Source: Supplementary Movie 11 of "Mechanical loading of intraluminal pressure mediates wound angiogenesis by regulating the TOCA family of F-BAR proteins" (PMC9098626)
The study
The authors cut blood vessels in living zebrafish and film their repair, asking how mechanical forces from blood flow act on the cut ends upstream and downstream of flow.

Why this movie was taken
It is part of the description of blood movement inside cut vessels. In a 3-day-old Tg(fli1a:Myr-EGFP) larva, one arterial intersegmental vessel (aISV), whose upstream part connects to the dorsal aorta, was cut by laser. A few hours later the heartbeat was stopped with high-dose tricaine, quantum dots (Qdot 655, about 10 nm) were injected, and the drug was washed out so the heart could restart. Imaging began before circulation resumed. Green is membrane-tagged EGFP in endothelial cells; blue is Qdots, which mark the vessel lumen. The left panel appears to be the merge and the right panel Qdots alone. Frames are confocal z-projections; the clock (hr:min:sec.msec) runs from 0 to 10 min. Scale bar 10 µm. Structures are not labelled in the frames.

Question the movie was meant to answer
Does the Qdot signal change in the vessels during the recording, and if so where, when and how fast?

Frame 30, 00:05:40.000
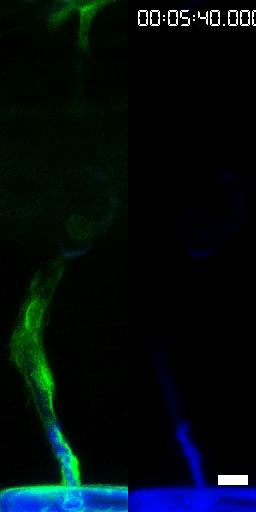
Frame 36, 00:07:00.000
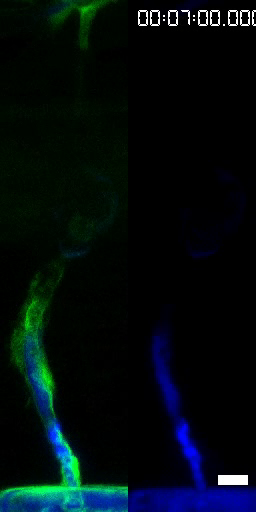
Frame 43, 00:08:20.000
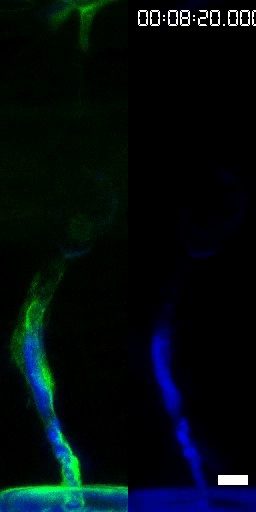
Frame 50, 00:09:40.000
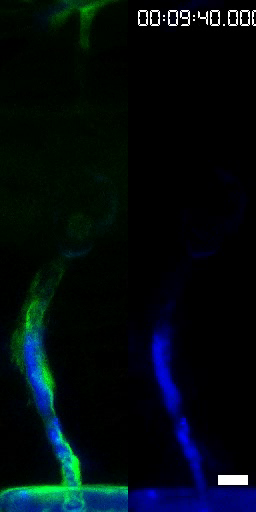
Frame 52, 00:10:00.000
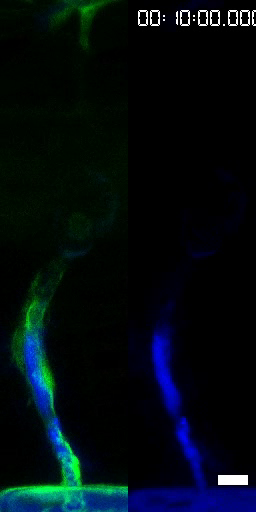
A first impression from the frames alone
A persistent narrow gate splits the stump lumen into two plasma compartments. Frames: Qdots fill the proximal 20-25 µm first. By 5:20-5:40 the signal drops abruptly there, with a faint, fairly even column beyond. The middle segment then brightens over about 3 min until the step largely disappears, but the column stays pinched at the same place to the end. Knowledge: 10 nm particles diffusing freely should even out over this distance in tens of seconds to a few minutes, giving a smooth gradient rather than a fixed step. Inference: a small aperture limits exchange and may shield the cut end from aortic pressure pulses. It could be a cell-cell junction, a nucleus bulging into the lumen, incomplete joining of two luminal segments, or a lodged blood cell. This matters for a study of force on the upstream end, because the tip may not feel full pulsatile load.

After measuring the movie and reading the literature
A narrow neck slows filling of cut vessel
In the one cut zebrafish vessel filmed while dye arrived, the base half-filled within a minute but the part beyond a fixed narrow spot took about two minutes, so a local bottleneck probably slowed the filling.

This rests on one vessel: of the movies available, only this one catches dye entering a cut stump. Nothing here can show what the neck is made of, and no pressure was measured.

When the heart restarts, Qdots fill the aorta between 4:20 and 4:40 and then creep into the cut vessel. The first reader saw the signal stop short part of the way up. I straightened the stump and measured the dye in each cross-section. The trough is real, lies 27-29 µm from the aortic wall and does not move. At 5:20 the segment beyond holds 11% as much as the base; it reaches parity about 3 min later.

A thin or deep stretch could look dark without resisting anything, so I divided every position by its own final brightness. Half-filling times still rise smoothly to 53 s at 25 µm, jump to 83-109 s over the next few micrometres, then climb slowly to about 155 s near 51 µm. The drop over 23-29 µm is about three to six times that in neighbouring windows. Local conductance is 0.17-0.33 of the neighbours' under varied display settings. Video compression does not explain it: both panels agree and the published figure shows the same shape.

Some results cut the other way. With the recorded final brightness, a diffusion model hardly needs a gate; it clearly prefers one only if the far segment is still about 25% short of its end level. The steepest barrier sits 2-3 µm before the darkest point, and dye width barely changes there. I therefore keep a leaky local bottleneck at about 0.7.

Its cause is a guess. Endothelial bulges flank it. By eye, 2 of 4 upstream stumps shown with Qdots have a waist: this one and Supplementary Fig. 4c, where it sits beside a bulge. Fig. 4b and Movies 7-8 do not. A trapped blood cell or a lumen partly collapsed during cardiac arrest remain possible.

Protection of the tip from pressure is not supported. A blind tube needs almost no flow to equalise mean pressure, and by my assumed values heartbeats would be damped only for a neck near half a micrometre in radius or finer; the measured conductance suggests a wider one.

The paper reads the filling as passive diffusion at about 0.3 µm/s. I found no mention of the neck, though Supplementary Fig. 4e displays it. Split and constricted lumens are known in zebrafish pruning and anastomosis. What is left is a caution: in this stump, front speed may partly measure a bottleneck.

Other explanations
(a) Thickness or optical depth alone, no extra resistance: about 0.15. For: the late trough is geometry or shading, green is also dimmer there, and the no-gate model fits nearly as well with the recorded plateau. Against: the step remains after self-normalisation; shading cannot change half-times. (b) Codec or display artefact: about 0.05. For: near a macroblock row, low values clipped. Against: both panels, no clear grid preference, independent figure, gamma tests. (c) Lodged unlabelled blood cell, still a real gate: about 0.2 within the real-resistance reading. For: a dim band in both green and blue at the trough. Against: it does not move for 5 min after flow returns; untestable without a marker. (d) Lumen collapsed during cardiac arrest and slowly reopening: about 0.25 within the real reading. For: apparent neck permeability rises from 0.24 to 0.49 µm/s over the six time points from frame 30 to 38, though this can also come from late-value bias; the paper reports that upstream stumps narrow on flow arrest. Against: the pinch persists to 10 min and outer green width at 28-31 µm is nearly flat (5.4 before, 5.6-5.7 after). (e) Slow inflow or beat-driven mixing rather than diffusion: about 0.1 as main transport; not excluded.

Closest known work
Nearest: PMC4401649 (passages opened): zebrafish vessel pruning, where a transcellular lumen collapses and splits the continuous luminal surface into two compartments; same kind of structure, but developing uncut veins and, in the passages read, no dye-exchange measurement. What is left as new: a time-resolved estimate of how much one neck slows exchange in one severed arterial stump. PMC9098626 (source, opened): same stump and dye; shows but does not describe the neck, and gives one overall speed. PMC11564304 (passages opened): luminal pockets, junctional constriction and discontinuous lumens in zebrafish anastomosis; no filling kinetics in the passages read. PMC10503221 (passages opened): states that endothelial nuclei can protrude into capillary lumens and could raise local resistance; mouse brain, static electron microscopy. PMC12238380 and PMC10721208 were seen as abstracts only. Six searches returned no report of a diffusion-limiting neck in a severed vessel stump.

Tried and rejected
Qdot width at the neck: hardly changes, too near resolution. Outer green width before and after flow return, to ask whether the far segment distends: mixed small changes, and drops at 31-40 µm (for example 5.7 to 4.6 at 34-40 µm) that may be threshold shifts from bleaching or channel bleed; no conclusion. A finer forward-model run gave no output and was replaced by a coarser one. Gates tested at 15-21 and 33-51 µm fitted no better than none with the recorded plateau. A second fall in late signal at about 57-61 µm, where the lit lumen fades towards the tip, was not separated from thickness or depth. Movies 7 and 8: no mid-stump step, and beads resting about 16 µm out in Movie 8 do not mark a Qdot trough.

